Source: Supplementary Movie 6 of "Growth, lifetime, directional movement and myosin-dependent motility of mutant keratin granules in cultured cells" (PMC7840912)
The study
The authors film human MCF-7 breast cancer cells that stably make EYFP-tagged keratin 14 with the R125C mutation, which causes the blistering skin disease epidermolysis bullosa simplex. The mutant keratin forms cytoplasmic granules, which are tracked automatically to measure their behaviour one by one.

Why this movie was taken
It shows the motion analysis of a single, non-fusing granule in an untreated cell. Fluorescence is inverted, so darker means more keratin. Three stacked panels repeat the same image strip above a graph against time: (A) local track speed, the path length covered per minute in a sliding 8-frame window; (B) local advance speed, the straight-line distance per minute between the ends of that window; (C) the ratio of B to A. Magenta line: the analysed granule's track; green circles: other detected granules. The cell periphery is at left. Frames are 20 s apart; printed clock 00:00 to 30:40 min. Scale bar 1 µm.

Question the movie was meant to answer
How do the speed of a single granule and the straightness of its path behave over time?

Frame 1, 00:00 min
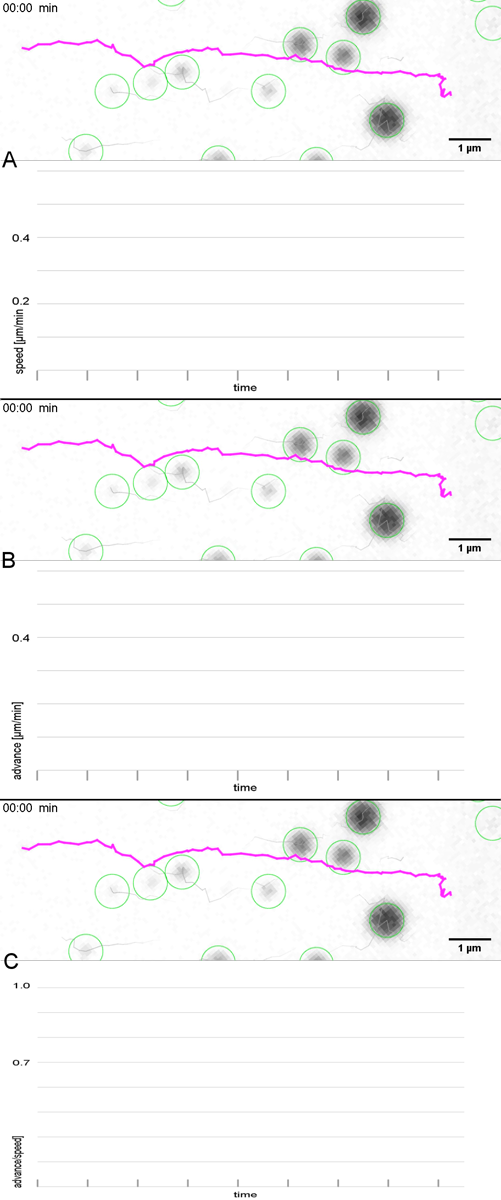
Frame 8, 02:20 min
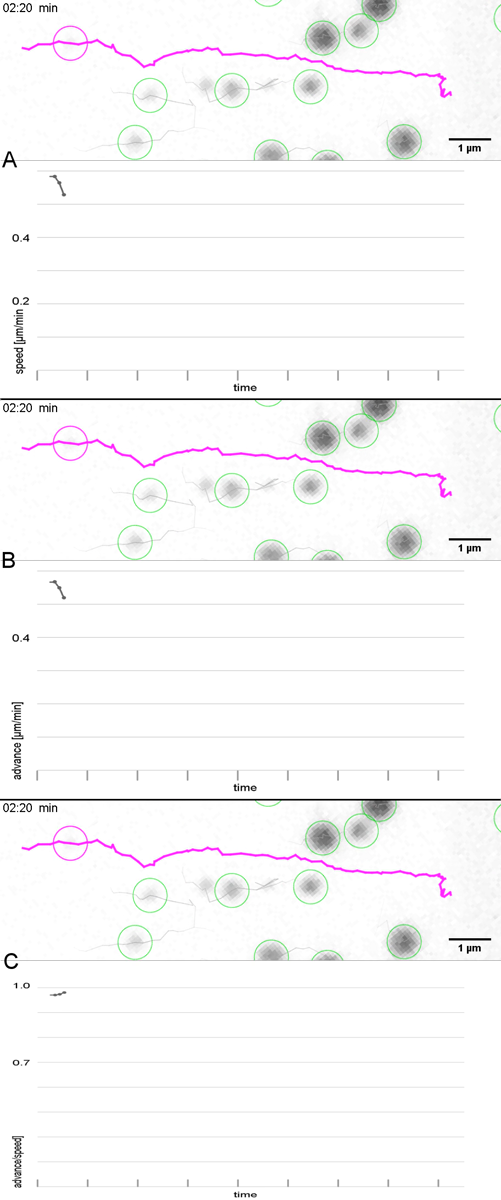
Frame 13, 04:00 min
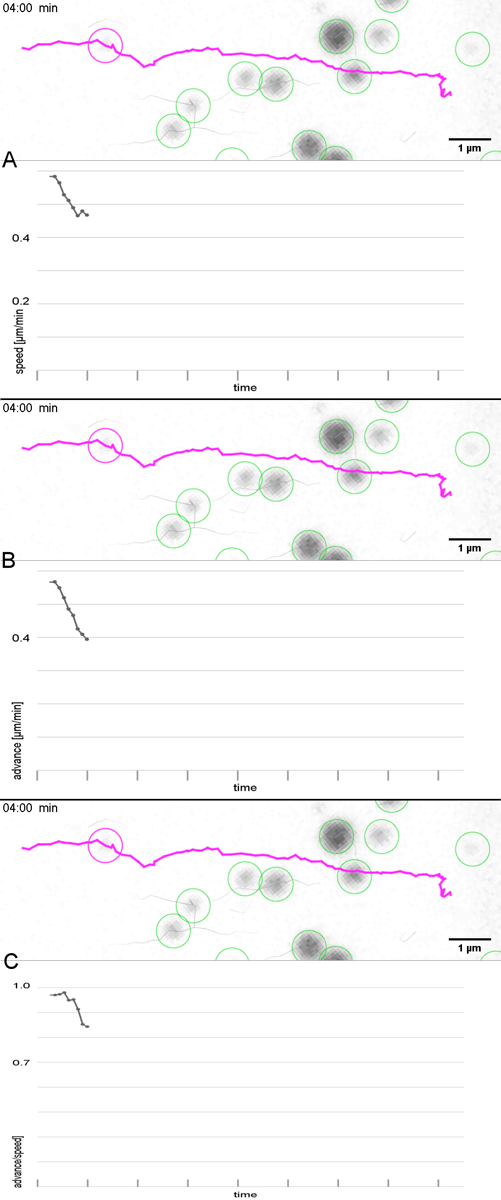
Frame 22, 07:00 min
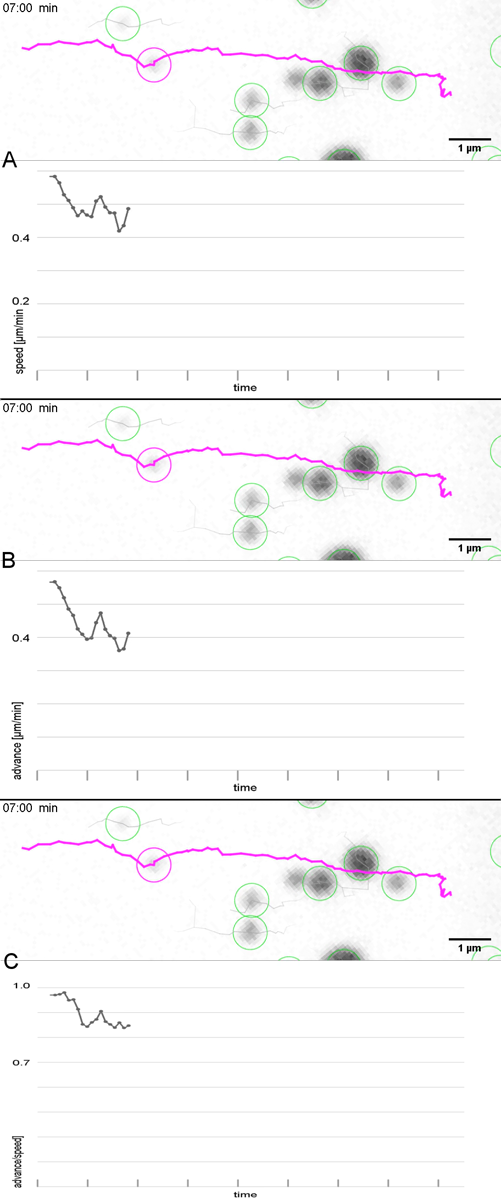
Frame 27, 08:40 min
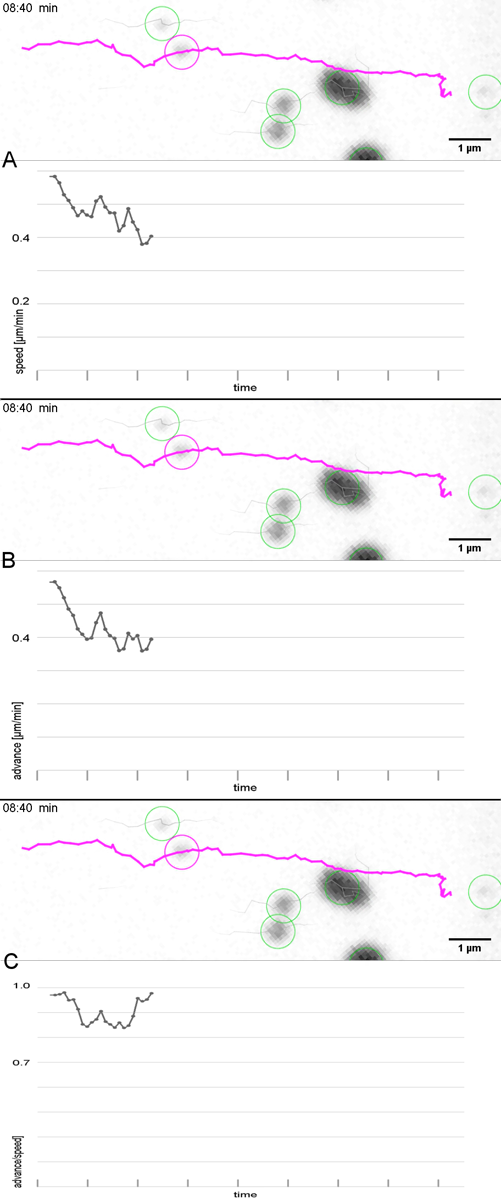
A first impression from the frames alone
Successive granules disappear in the same deep zone throughout the movie. Seen: the notes treat these losses one by one, but they cluster in space. A dense deep granule fades by 03:40. The granule leading on the route fades by about 08:40. The repeatedly fused body dims and drops out by about 17:20. The next leader drops out by 23:40. The analysed granule is last detected at 30:00. All five were last seen at similar depth, most within about 1 µm of the tangle, although their sizes and histories differ. Established: keratin granules mature and dissolve during inward transport. Inference: a fixed place, such as a local kinase or phosphatase environment or the edge of the actin-rich zone, may trigger disassembly better than age does. Main alternative: the cell thickens inward, so granules riding the upper cortex could leave a fixed focal plane at a repeatable depth. Narrowing during fading argues against simple blur but does not exclude this. Dense granules on either side persist at the same depth, so depth alone is not enough.

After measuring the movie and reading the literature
Keratin granules dissolve at one deep zone
Clumps of mutant keratin drift inward from the cell edge and dissolve on reaching a narrow ring inside the cell, which the source paper already reports; in one re-tracked cell, where a granule was predicted its loss better than how old it was.

Mutant keratin 14 granules form near the edge of MCF-7 cells, ride the inward cortical flow, grow, and vanish. The first reader noticed that five granules in Movie 6 vanish at one depth. All five are there, last detected at 9.9, 9.9, 10.4, 10.4 and 10.7 µm along the strip. Four lie within 1 µm of the tangle. The dense neighbour said to persist was already declining when the movie ended.

What this cannot test comes first. There are no z-stacks, no cell-height marker and no kinase or phosphatase experiment, so the cause of the zone is unknown. The fading does look like dissolution: in six granules, fading ones are mostly as narrow as growing ones of equal brightness, though a few fits are slightly wider. Multi-plane projections show the same losses.

Movie 1 allows the place-against-age test, in one cell. Of 222 granules followed from birth to fading, about 200 were lost within 1 µm of a ring fitted without them. The scatter is 0.63 µm; giving granules each other's lifetimes would give 2.33 µm. Loss depth barely depends on birth depth (slope 0.07±0.03, where a clock predicts 1), and lifetime shortens 2.3±0.2 min per µm. Depth predicts the start of shrinking better than age or size (AUC 0.876, 0.818, 0.840).

Several results pull the other way. Size explains 18% of the remaining loss depth. With size and speed held, loss depth rises 0.21 µm per µm of birth depth. Small granules end about 0.4 µm further out. Selection required at least 2 µm of travel, and 749 sudden endings were excluded. In Movie 7 losses scatter more (SD about 1.8 µm), and blebbistatin, which nearly halved speed, moved loss outward from 7.1 to 6.6 µm, a small shift in the timer's direction in too short a recording. The ring also contracts with the birth zone, so it is fixed only relative to the cell. Place as the main determinant is likely (0.75), not shown. Actin in Movie 10 shows no step at the inner border.

The source paper already reports the main result: granules disappear at a distinct transition zone where the thin lamellum meets thicker cytoplasm, with all disappearances plotted as an inner ring (Fig. 3C), shrinkage mapped there (Fig. 4D) and this very granule's brightness plotted (Fig. 4C). Keratin models also place disassembly in space. Only the place-against-age comparison is absent from the text read. I score the finding as real, already in the source paper, and of low novelty.

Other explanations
1. Age or timer as main cause. For: age alone predicts shrink onset moderately (AUC 0.818); size-adjusted slope 0.21; small outward shift under blebbistatin. Against: unadjusted slope 0.07 rather than 1; shuffled-lifetime scatter 3.7 times too large. Likelihood 0.1.
2. Granules leaving the focal plane. For: the paper places the ring where the thin lamellum meets the thick body, the geometry that would cause it; a few fading fits are slightly wider. Against: mostly no broadening in six granules; losses also appear in 5-plane (Movie 1) and 6-plane, 3.44 µm (Movie 7) projections. Needs z-stacks; cannot be excluded here. Likelihood 0.07.
3. Size limit. For: size predicts onset nearly as well as depth (AUC 0.840) and explains 18% of loss-depth variance. Against: adds nothing to depth for onset; peak sizes vary widely. Likelihood 0.06.
4. Tracking, overlay or bleaching artefact. For: 749 sudden endings had to be excluded and Movie 1 is saturated. Against: losses seen by eye and in masked fits; total signal stable. Likelihood 0.02.
5. Actin edge as trigger: Movie 10 LifeAct falls smoothly with no step at the inner granule border, in a lateral average that blurs curved edges. Cannot tell.

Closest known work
PMC7840912 (source, opened) is nearest: same cells and movies, reports and plots the loss ring. Left as new: only the comparison of position with age, in one cell.
PMC7177522 (opened, passages): K14 R125P model and movies; peripheral particles move inward and must disassemble before the interior. Same: spatial confinement. Differs: particles also join filaments; no per-granule loss map in the passages.
PMC4379186 (opened, passages): wild-type keratin turnover model; best fit has disassembly localised near the nucleus with active inward transport. Differs: whole network, wild-type, perinuclear.
PMC7067805 (listing only, not opened): inward keratin flow in migrating keratinocytes.
Older granule and p38 work was searched by title and not found, so not compared.

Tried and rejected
Defocus: disfavoured by width-amplitude comparison in six granules, not excluded. Bleaching: total signal near constant. Timer as main cause: disfavoured by slopes and shuffles, with a size-adjusted remainder. Circular ring fit: repeated with five-fold cross-validation; slope rose from 0.04 to 0.07, scatter from 0.57 to 0.63 µm. Actin edge: Movie 10 profile uninformative. Blebbistatin: too short to decide. Sudden endings (749 tracks) were kept out of the loss map; saturation in Movie 1 makes onset times approximate. Could not be run: z-stacks, second-cell age test, cell-height map.

